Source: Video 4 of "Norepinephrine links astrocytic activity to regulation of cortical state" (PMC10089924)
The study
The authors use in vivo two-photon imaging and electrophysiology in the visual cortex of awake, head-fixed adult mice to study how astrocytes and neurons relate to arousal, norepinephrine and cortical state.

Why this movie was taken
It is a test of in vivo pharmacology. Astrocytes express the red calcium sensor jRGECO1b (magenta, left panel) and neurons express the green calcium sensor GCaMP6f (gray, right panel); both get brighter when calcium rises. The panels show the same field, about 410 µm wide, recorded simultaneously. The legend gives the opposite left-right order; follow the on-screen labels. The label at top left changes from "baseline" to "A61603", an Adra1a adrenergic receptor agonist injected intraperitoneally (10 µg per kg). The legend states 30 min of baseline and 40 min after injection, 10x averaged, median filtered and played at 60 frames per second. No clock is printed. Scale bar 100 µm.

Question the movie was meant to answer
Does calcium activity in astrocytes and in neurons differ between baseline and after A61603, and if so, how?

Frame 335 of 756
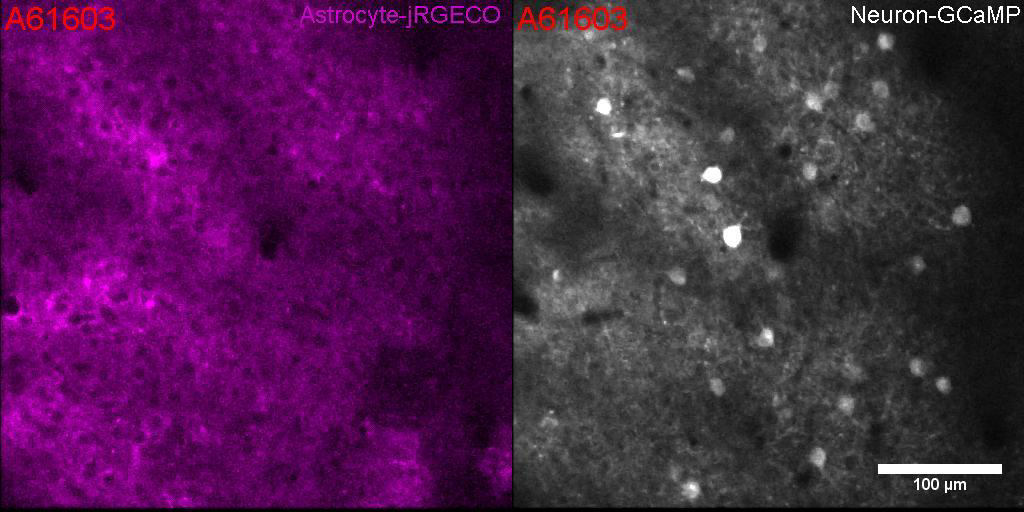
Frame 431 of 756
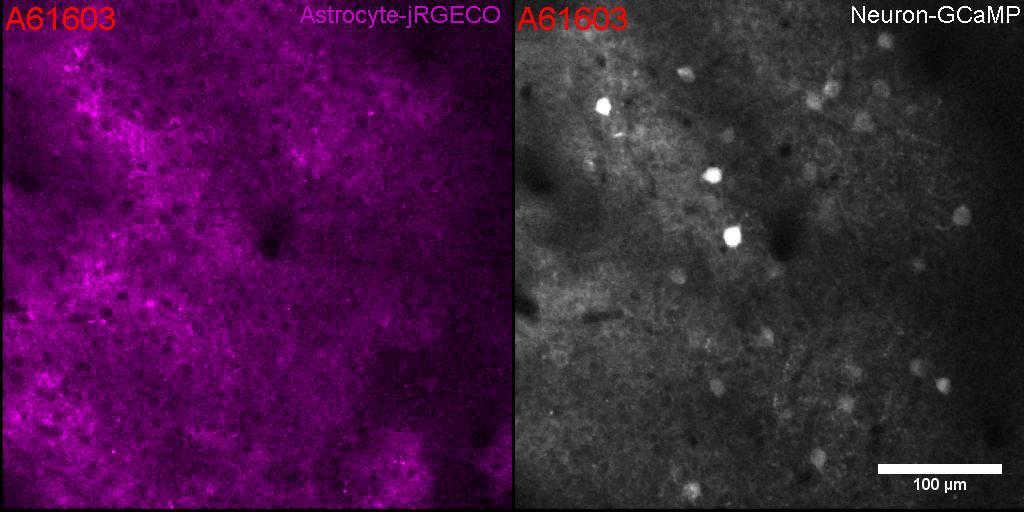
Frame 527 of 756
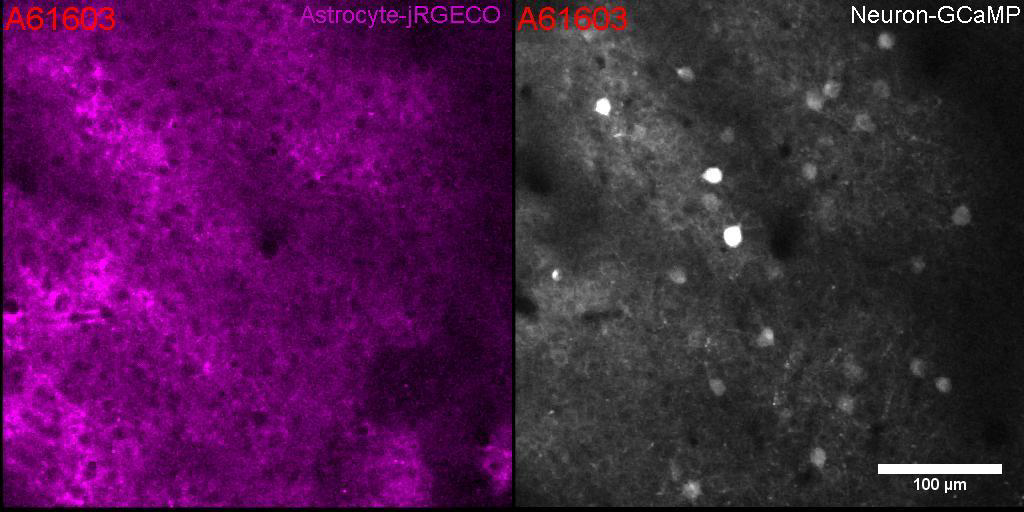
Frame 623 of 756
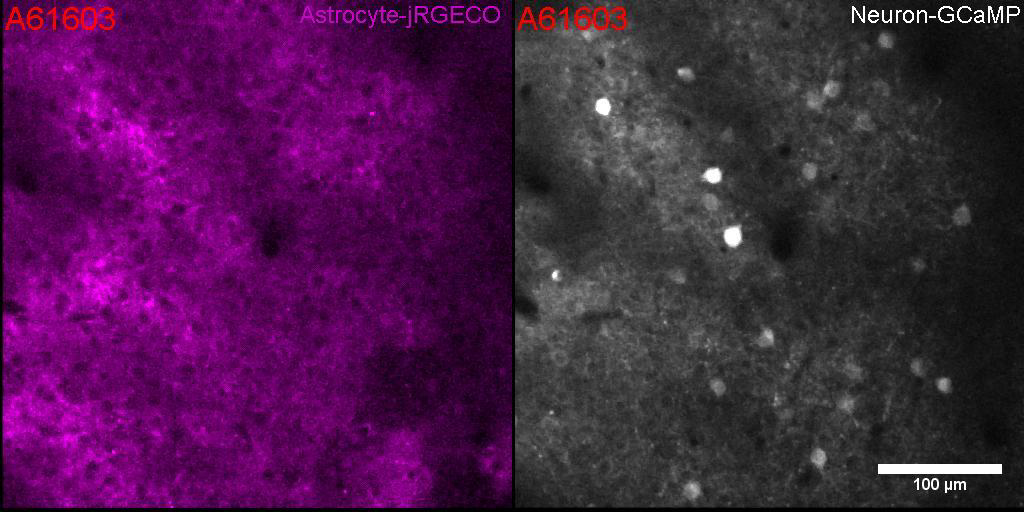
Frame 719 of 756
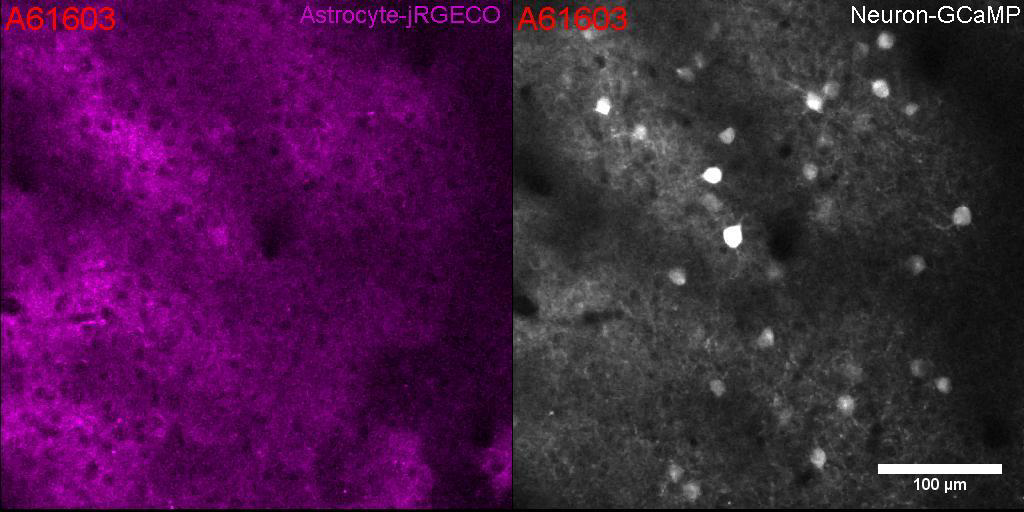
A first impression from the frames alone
Systemic Adra1a agonist is followed by repeated discrete astrocyte network episodes, not a sustained calcium rise. Seen: broad jRGECO1b rises (for example 410, 527, 561, 647, 668) alternate with near-resting frames (474, 518, 539, 582, 604). My notes count about 22 rises covering at least a quarter of the field, roughly every 1 to 2 min, against one at baseline (191). Established: Adra1a couples through Gq to IP3 and store release, and an agonist given systemically should remain present for many minutes. Inference: steady receptor drive is turned into pulses, either by an excitable IP3 and store-refill cycle or because the drug makes astrocytes answer ordinary arousal bouts they previously ignored. These predict different things: an intrinsic rhythm against gating of external input.

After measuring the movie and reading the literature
Noradrenaline-receptor drug makes astrocytes and neurons pulse together
In the one mouse shown, after a drug that activates one type of noradrenaline receptor, astrocytes over much of the imaged cortex lit up about every minute and a half on top of a small lasting rise, and 26 of 28 of these pulses came with a pulse in the surrounding neurons, a behaviour the paper itself plots and calls oscillatory.

What could not be tested comes first: this is one mouse, without vehicle movie, behaviour trace, noradrenaline sensor or receptor deletion, so cause and direction stay open.

Adra1a is a Gq-coupled noradrenaline receptor (established). The reader saw that its agonist A61603 is followed by astrocyte calcium pulses and not a plateau, and asked whether these are an intrinsic rhythm or gated input.

The pulses are real. Episodes covering over a quarter of the field go from 1 in 30 min to 27 in 40 min, and peaks above 10% from 3 to 28, also in absolute units. They recur every 33-178 s, mean 85 s. At a 5% threshold the contrast is only 15 against 32, so size changes as well as number. A typical tile joins 20 of 28 episodes. Saturation, repeated frames and leakage do not explain them. The field jumps 7-8 px at the label change, perhaps with a focus change, but pulses within the drug period do not depend on that.

'Not sustained' is half right. The level between pulses stays at baseline for several minutes, then climbs; this floor equals about 62% of the late mean increase.

Neurons pulse too: 26 of 28 astrocyte peaks lie within 11 s of a neuropil peak, against at most 17 after shifting the traces, and neuropil events rise from 6 to 26 in absolute units. Neither side leads at this sampling: 5 before, 17 together, 6 after. Counting active neuron bodies gives weaker support, beyond chance at one threshold of three.

I infer a shared circuit or arousal fluctuation, about 55%. A store-refill clock is less favoured: no dominant period, no dependence on the preceding interval, yet intervals are more regular than random and direction is unknown. Gating alone is insufficient because neuronal events also change; a gain increase is neither shown nor excluded (0.09 against 0.14, p=0.15). In other mice at a lower dose, low-frequency LFP power waxes and wanes after A61603 in the example trace, which fits a circuit-wide fluctuation.

The source paper already shows this. Fig. 6b plots repeated astrocyte spikes after injection, and the text says neurons show 'similar oscillatory activity as astrocytes'. It gives no episode counts, floor-pulse split or mechanism test, and its z-scoring probably hides the amplitude change (inference). Astrocyte oscillation and refractoriness with running are known. The finding is correct but already reported; little is left as new.

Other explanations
1. Gain or gating: astrocytes answer bouts they ignored before. About 20% as main cause. FOR: an astrocyte rise >10% accompanies 2 of 6 baseline neuropil events >15% and 26 of 28 after drug. AGAINST: neuropil events themselves become about 3.5 times more frequent; with matched neuropil size the astrocyte response is 0.09 (n=7) against 0.14 (n=11), p=0.15, so a gain change is neither shown nor excluded.
2. Astrocyte-intrinsic IP3/store-refill rhythm, neurons following. About 18%. FOR: intervals more regular than random with a 33 s dead time (p=0.016; 0.0004 with 22 s), the dead time being taken from the same data; direction is unresolved, so neurons could follow. AGAINST: neuropil events are nearly as regular (CV 0.44-0.48, and 0.29 above 20%); no dominant period; peak size independent of the interval before it (r=0.18); astrocyte response per neuropil event does not rise clearly with time since the last episode (rho=0.10, p=0.6; medians 0.53 under 60 s, n=8, and 0.73 beyond, n=21, which leans the other way).
3. Injection stress or more running as main cause. About 5%. FOR: onset within 1 min. AGAINST: intervals do not lengthen over 40 min (p=0.46); saline did not change mean astrocyte event rate in a different experiment (Fig. 4b). Running after A61603 is not reported in what I read.
4. Focus, blood or display. About 2% as full explanation. AGAINST: astrocyte floor rises as neuron floor falls. FOR a minor share: the dark vessel shrinks in red (804 to 596 px) and grows in green (754 to 904) during episodes.

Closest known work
Nearest: PMC10089924 (source, opened): same drug, species, region and reporters, pulsed behaviour plotted and called oscillatory. Left as new: only the counts, the delayed floor rise and the peak-by-peak match, in one mouse.
PMC10278990 (opened): awake mouse cortex, astrocyte responses to running with somatic oscillations (0.1-0.3 Hz), neurons first by seconds, refractory below 30 s; cites drug-evoked oscillations in culture and slices. No agonist in vivo.
PMC7710743 (opened): astroglial alpha1A receptor needed for vigilance-driven activation; no A61603 passage found.
PMC11142048 (opened): A61603 mimics noradrenaline on hippocampal synapses in slices; no in vivo pulses in the passages read.
PMC12490766 (opened), PMC7947346 (opened), PMC8021869 (opened): related receptors or reviews; passages read do not describe pulsing under steady agonist in vivo.
Ten searches gave no other in vivo A61603 astrocyte imaging.

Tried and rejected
First registration reported no shift and was wrong; a band-passed correlation found the 7-8 px jump. My earlier wording 'neuropil first', 'one-to-one' and 'every part of the field' did not survive: 5 neuropil peaks lead, 17 tie, 6 lag; 26 of 28 and 26 of 30 match; tiles join 0 to 28 episodes. The 28-of-28 result used a loose criterion (neuropil above 10% within the two samples before, shift mean 71%, maximum 86%). Active-neuron counts beat the shift test only at the lowest of three thresholds. Refractoriness, dominant period: nothing clear. Matched gain: right direction, p=0.15. Bleed-through as cause: rejected, though a small leak remains (residual r=0.50). Vessel size: opposite in the two channels.

